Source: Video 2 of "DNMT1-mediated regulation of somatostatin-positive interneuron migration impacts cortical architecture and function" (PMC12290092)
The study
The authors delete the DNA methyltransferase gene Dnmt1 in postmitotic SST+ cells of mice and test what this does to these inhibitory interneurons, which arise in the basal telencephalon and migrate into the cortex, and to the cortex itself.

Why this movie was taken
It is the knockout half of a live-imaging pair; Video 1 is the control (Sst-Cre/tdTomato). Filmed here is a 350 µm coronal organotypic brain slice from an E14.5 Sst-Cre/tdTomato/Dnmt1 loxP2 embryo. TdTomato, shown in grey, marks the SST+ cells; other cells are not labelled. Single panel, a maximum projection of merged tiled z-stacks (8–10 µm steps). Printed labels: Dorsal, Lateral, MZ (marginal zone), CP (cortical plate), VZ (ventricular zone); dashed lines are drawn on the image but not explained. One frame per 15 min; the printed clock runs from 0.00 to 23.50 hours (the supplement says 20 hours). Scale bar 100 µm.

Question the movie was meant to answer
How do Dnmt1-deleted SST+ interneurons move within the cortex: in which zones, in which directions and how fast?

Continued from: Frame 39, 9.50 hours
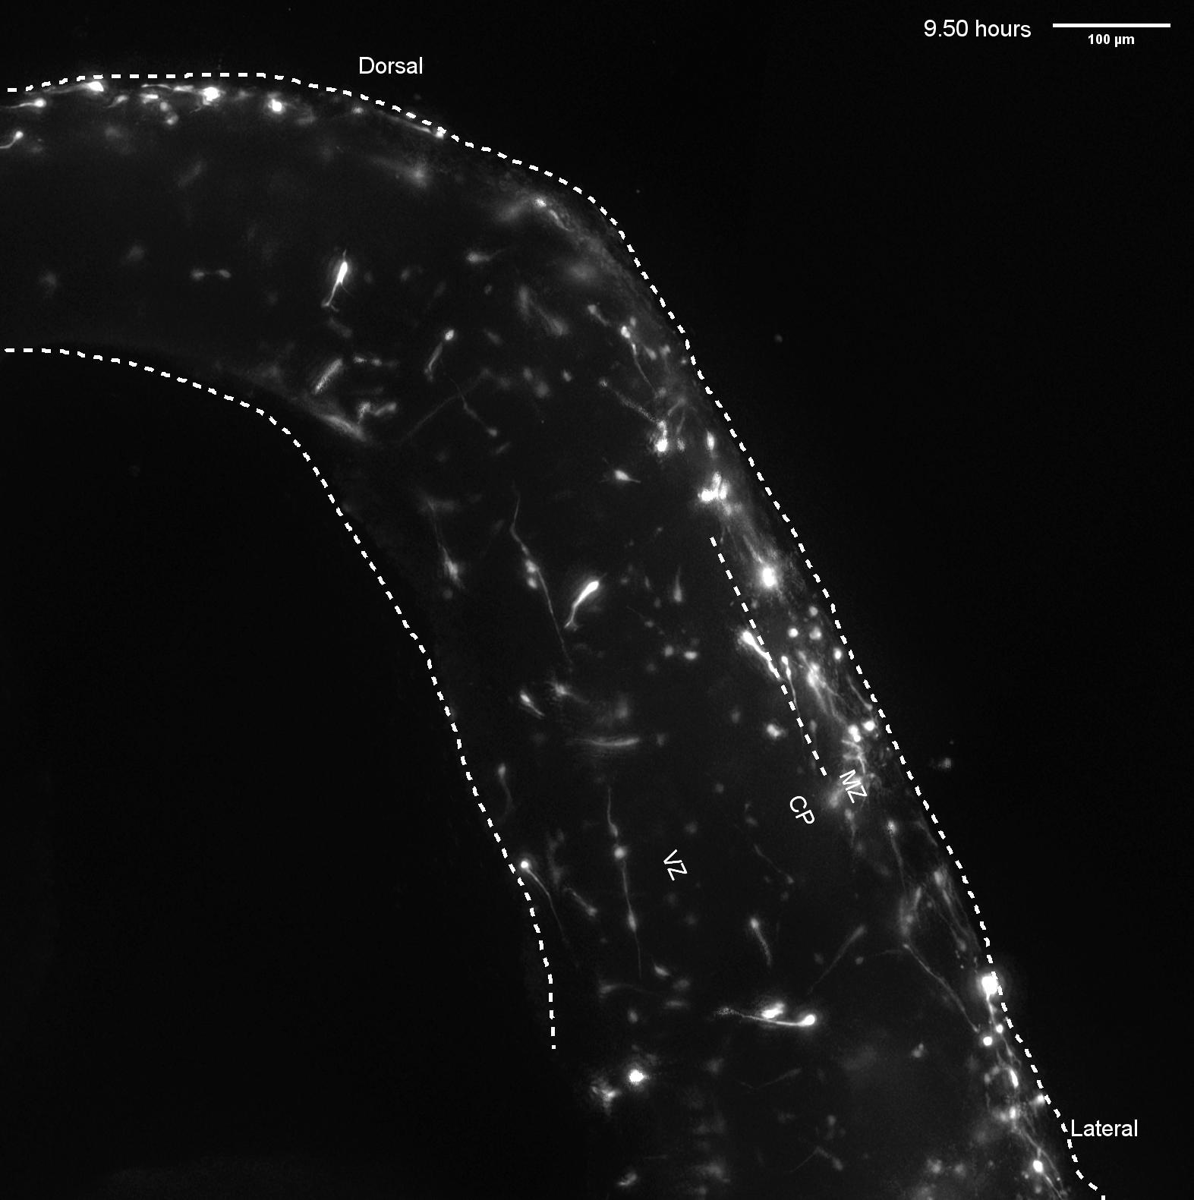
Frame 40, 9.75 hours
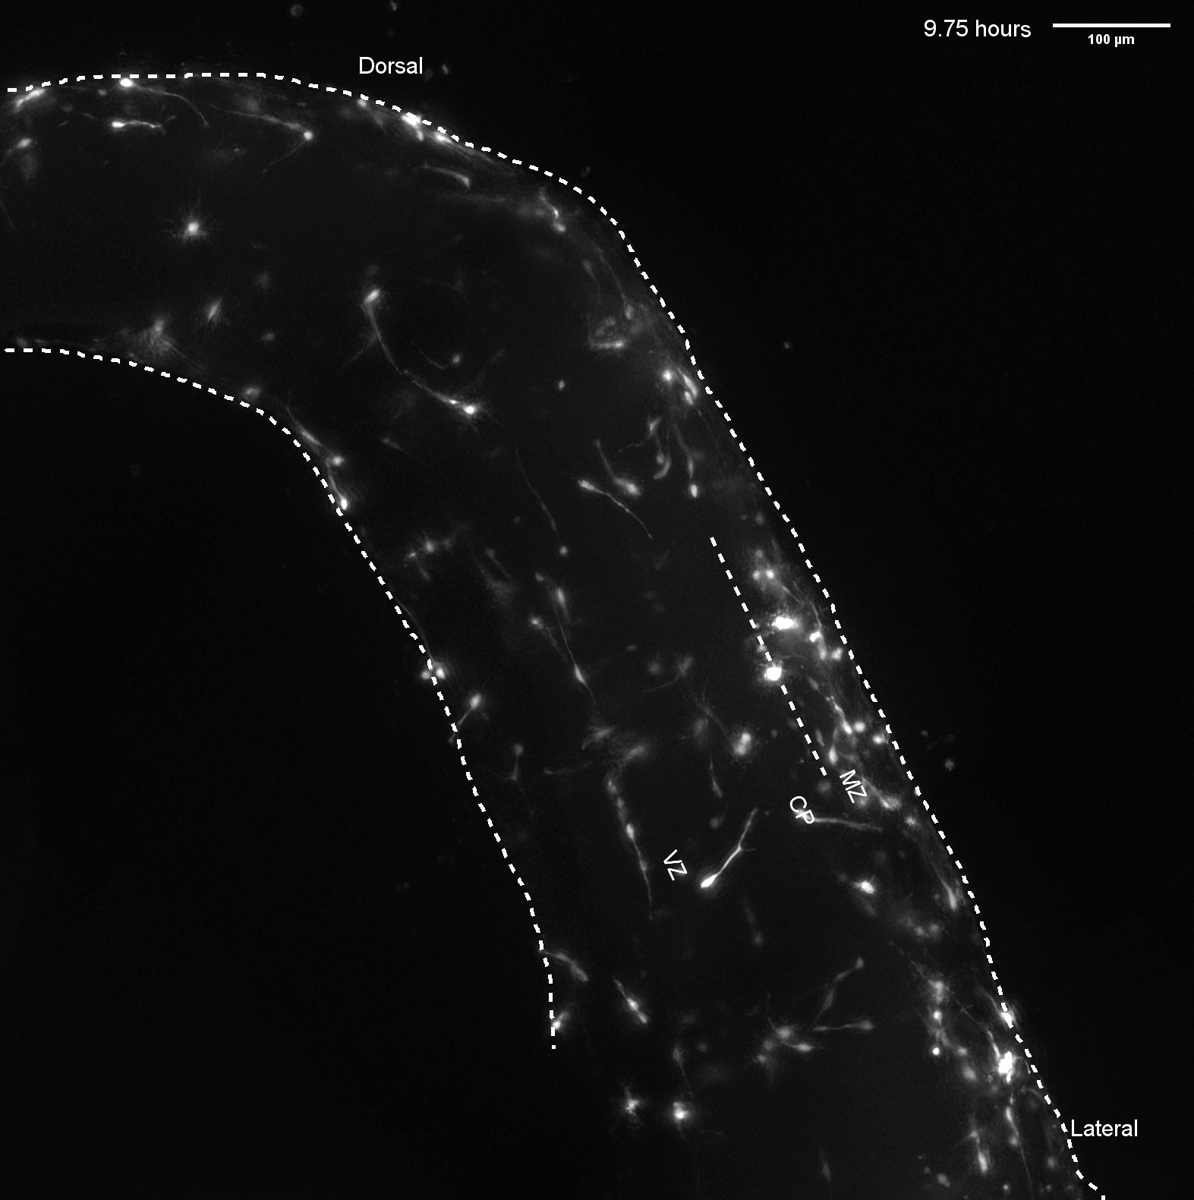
This image tells us nothing about what the knockout SST+ interneurons were doing at 9.75 hours, because it is out of sequence. At the speeds seen so far a soma covers 10–25 µm in a quarter-hour, about 50 µm at most, yet nearly every cell in the MZ, CP and deep wall has a different position, shape or neighbours. Apart from its clock, the image is identical to the one stamped 21.50 hours, so a much later state of the same slice has been inserted here.

The apparent loss of the lateral streamer, the two emigrants and the cluster is therefore not migration, death or dispersal, and no new heading or speed can be read from it. The true 9.75-hour state is missing, a gap of one sample. At ordinary migration speeds that is too short to lose most cells, so tracks can be carried from 9.50 hours to the next image.

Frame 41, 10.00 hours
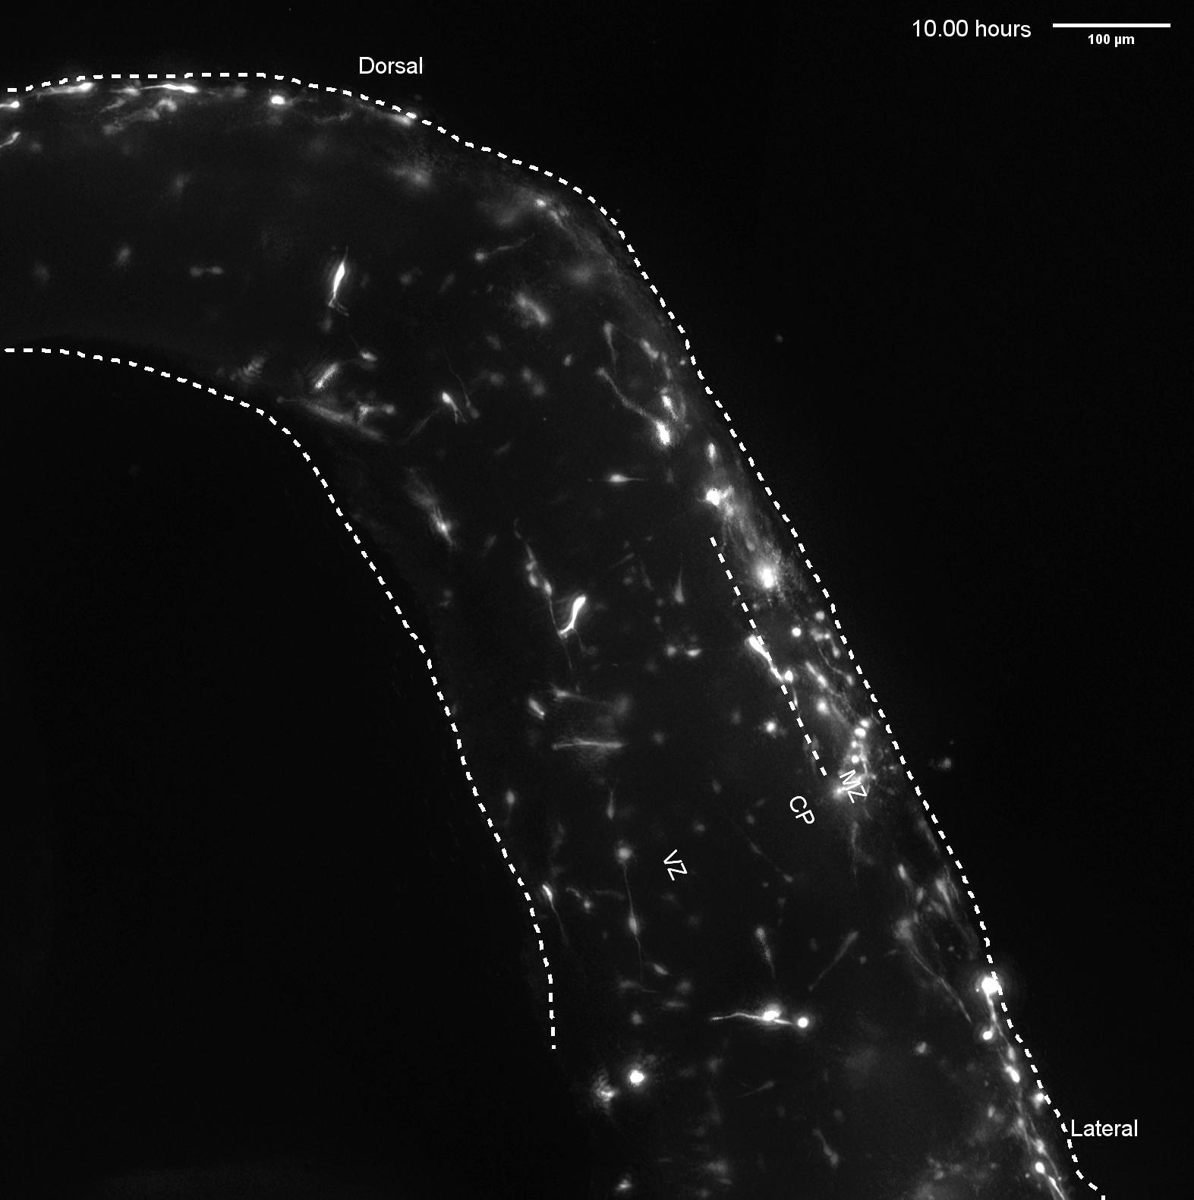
The SST+ interneurons carry straight on from their 9.50-hour positions, so the population never rearranged; only one sample was lost. Across this half-hour most cells move a few to 20 µm, as expected. The lateral streamer, now deep in the wall, holds its soma almost still while its process reaches about 80 µm toward the ventricle, past a bright cell that has not moved since the start. This again looks like a cell committing its process before its nucleus.

The second emigrant creeps about 15 µm toward the ventricle as its process bends and shortens. The first rests near the MZ but keeps a long oblique process pointing dorsomedially. In the dorsal wall, the fast cell probably continues about 50 µm inward and ends with a branched tip, while the cell that left the dorsal MZ stays put and grows a process back toward the pia. The cell beside the cluster creeps laterally along the MZ/CP border. Dnmt1-deleted cells thus show slow, paused and fast phases side by side, with headings still mixed.

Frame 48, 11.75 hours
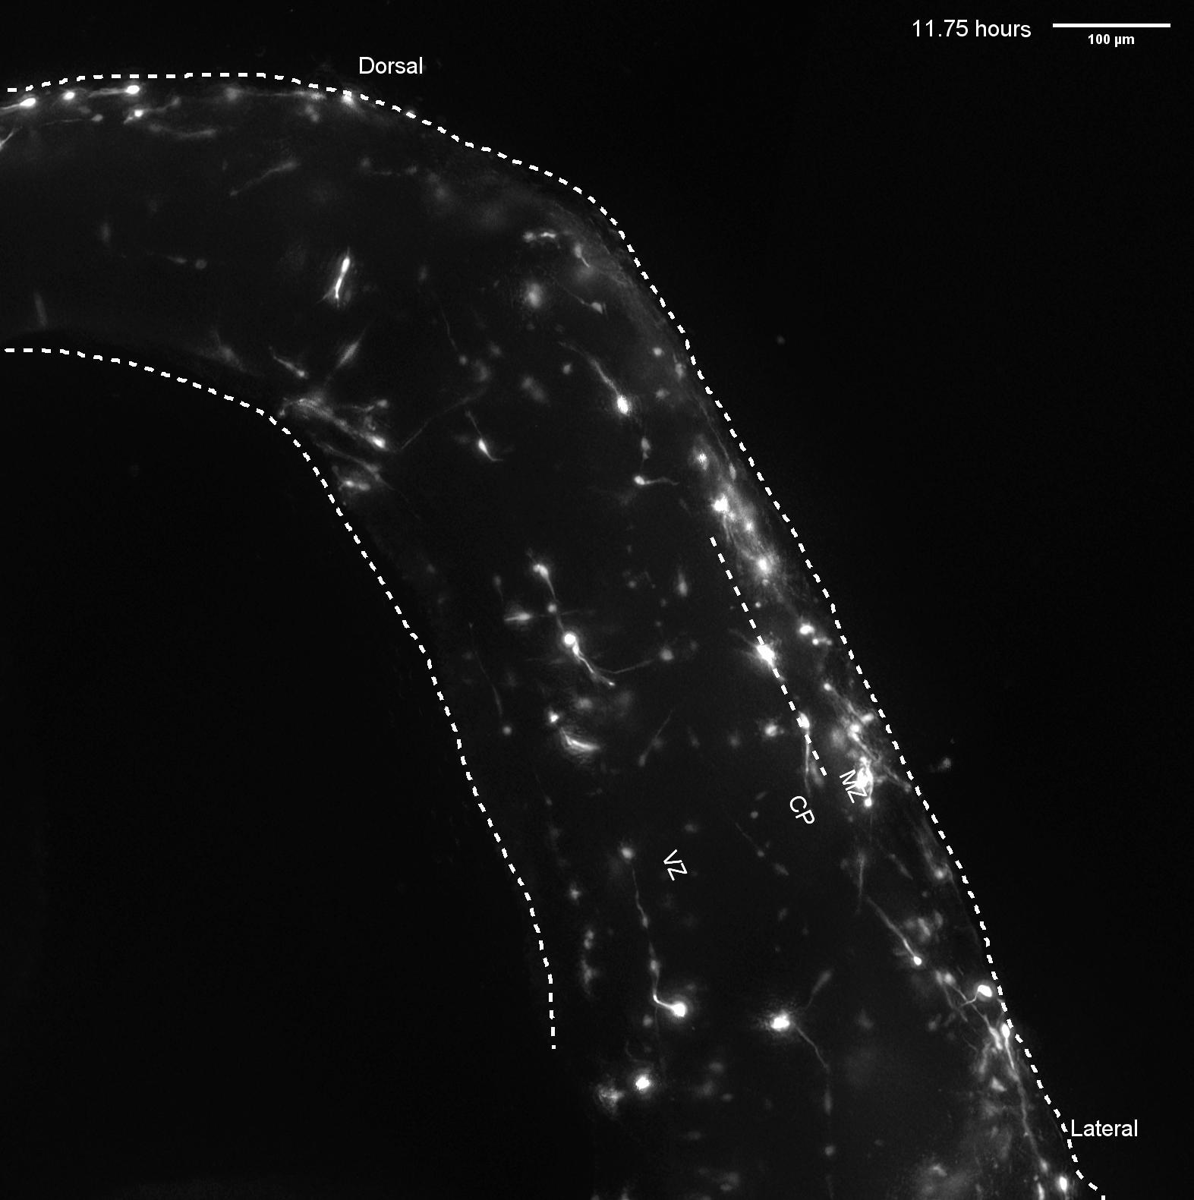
The knockout SST+ interneurons show process-led migration with repeated repolarisation. In the deep lateral wall, the streamer's soma slips past the long-stationary bright cell and follows its process toward the ventricle for about 110 µm, near 90 µm/h, then stalls by 11.25 hours while the process bends dorsally, probably redirecting the next step. The stationary cell meanwhile extends a process laterally without moving.

Farther dorsally, the second emigrant advances about 25 µm, rounds up by 10.5 hours and stops, then grows a new laterally directed process. Here rounding was a reversible pause, making turning a better explanation than poor health for at least some earlier rounded cells. The first emigrant ends its long rest near the MZ and follows its oblique process dorsomedially for about 40 µm, mostly after 11 hours.

At the lateral MZ, a cell heads dorsally and inward behind a long process at roughly 70 µm/h, then stalls. Another creeps laterally along the MZ/CP border at about 20 µm/h. Dnmt1-deleted cells thus keep both pace changes and varied headings; whether pauses are longer than normal needs the control.

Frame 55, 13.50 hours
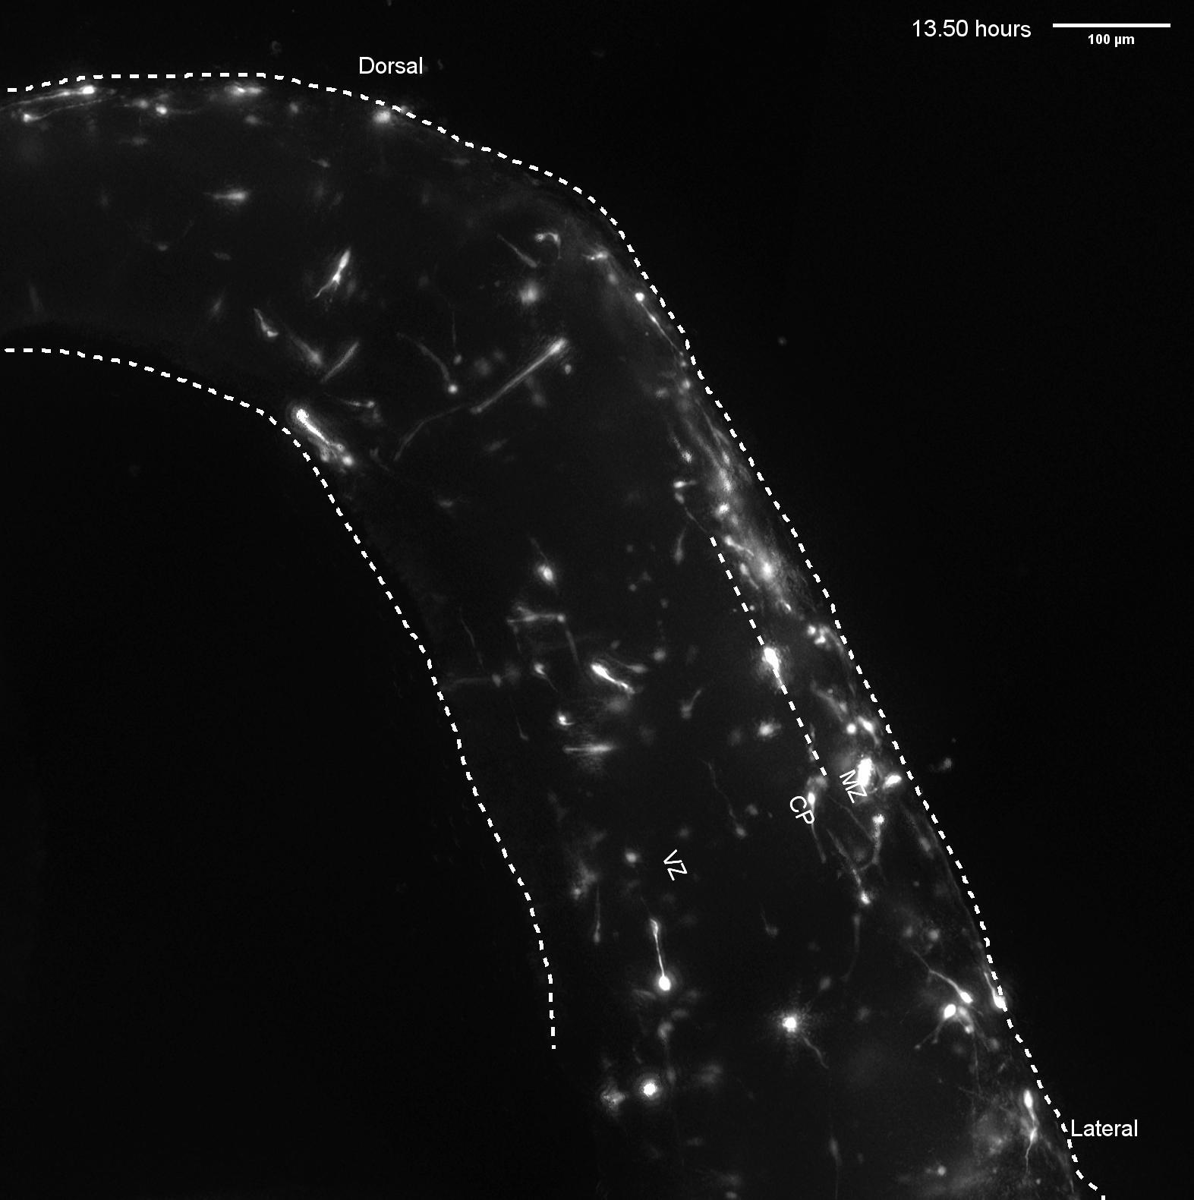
Knockout SST+ interneurons now carry out turns that their processes had already set up. In the deep lateral wall, the streamer's soma rounds the bend in its dorsally redirected process, moving only about 25 µm while the process straightens and shortens, so the earlier stall was a steering pause. The stationary cell nearby stays put and keeps its laterally directed process.

In the dorsal wall, the first emigrant shows the same order more clearly. Between 12 and 13 hours its soma moves only about 25 µm while its leading end hooks over toward the ventricle. In the next quarter-hour the soma probably jumps about 40 µm round the hook, leaving a thick, roughly 90 µm process pointing obliquely toward the ventricle, so the new heading is fixed before the nucleus turns.

The stalled lateral MZ cell resumes at about 40 µm/h, going dorsally and inward. The border cell that had been creeping advances about 60–70 µm laterally, mostly between 12 and 13 hours, and enters the CP's edge before slowing. Dnmt1-deleted cells can therefore resume after pauses and repolarise; only the control can show whether they do so abnormally often.

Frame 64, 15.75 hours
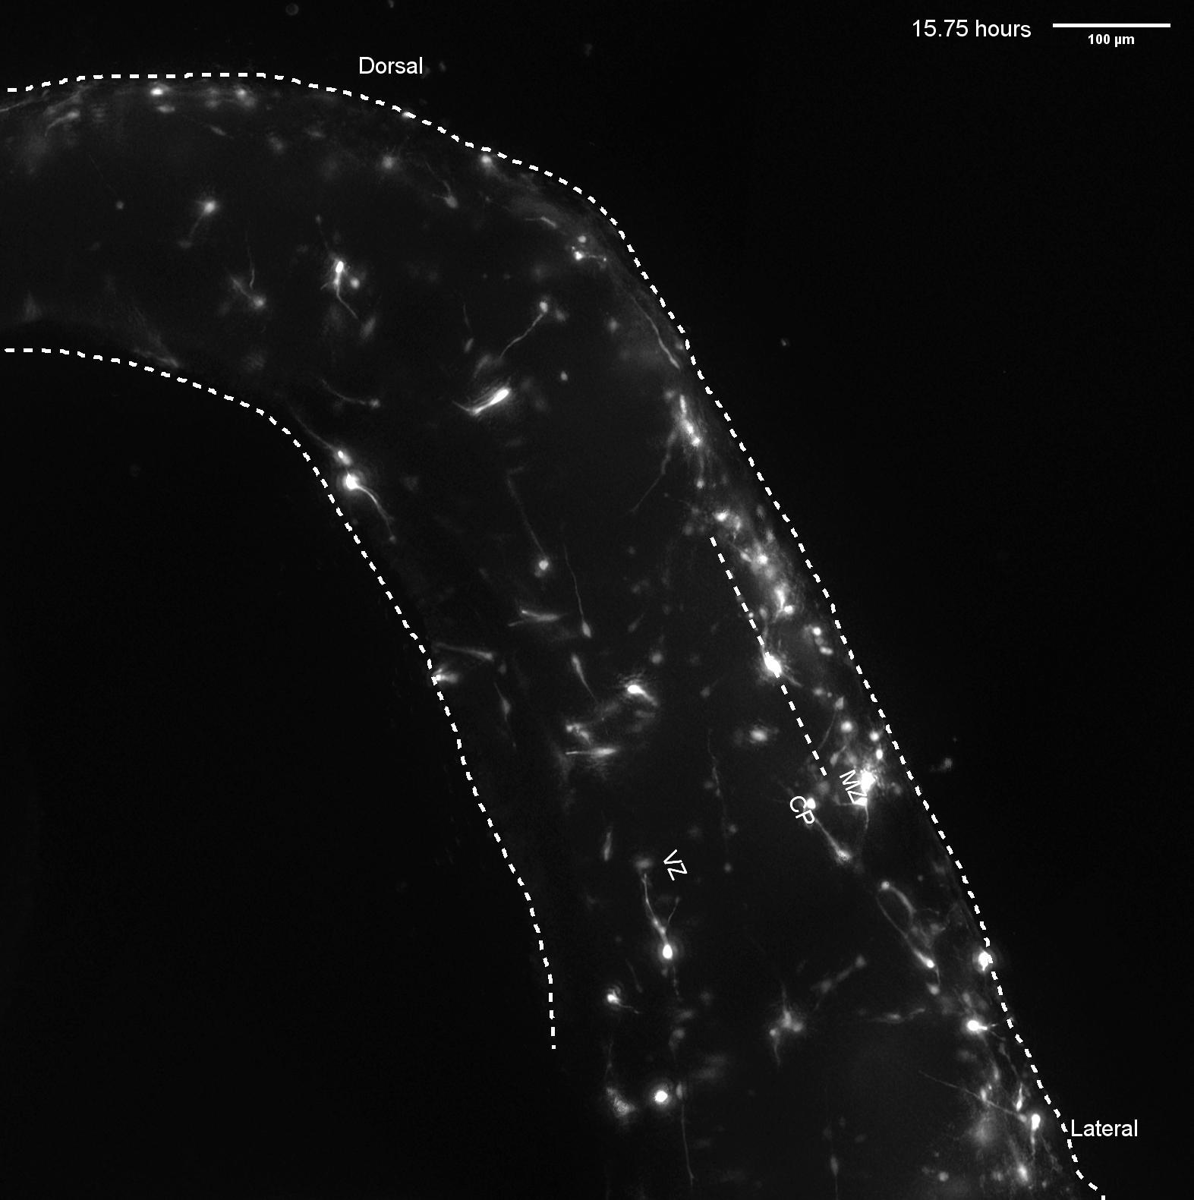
Knockout SST+ interneurons again grow and test processes before moving their somata. At the ventricular edge, one bright soma advances about 25 µm by 14 hours, then slows for over an hour while its laterally directed process lengthens and forks. A bright soma then lies about 30 µm along that route, probably by nucleokinesis, though a second body alongside leaves identity uncertain.

In the dorsal wall, the first emigrant glides roughly 60 µm toward the ventricle at a steady 25–30 µm/h. Its process tip holds its place, so the process shortens from about 90 to 30 µm, until a new tip bends dorsomedially near the end. A separate cell appears behind it, heading inward along a process of about 50 µm. Deeper in the wall, another soma stays put but grows a long, dorsally pointing process, preparing a heading without yet committing.

In the lateral MZ two cells shift dorsally by about 40–45 µm, while a neighbour barely moves and keeps a fine inward probe. In the dorsal MZ a cell drops about 40 µm inward, probably another exit. In the deep lateral wall, the cell that rounded its bend advances 25 µm dorsally and branches. Pauses thus remain exploratory without Dnmt1.

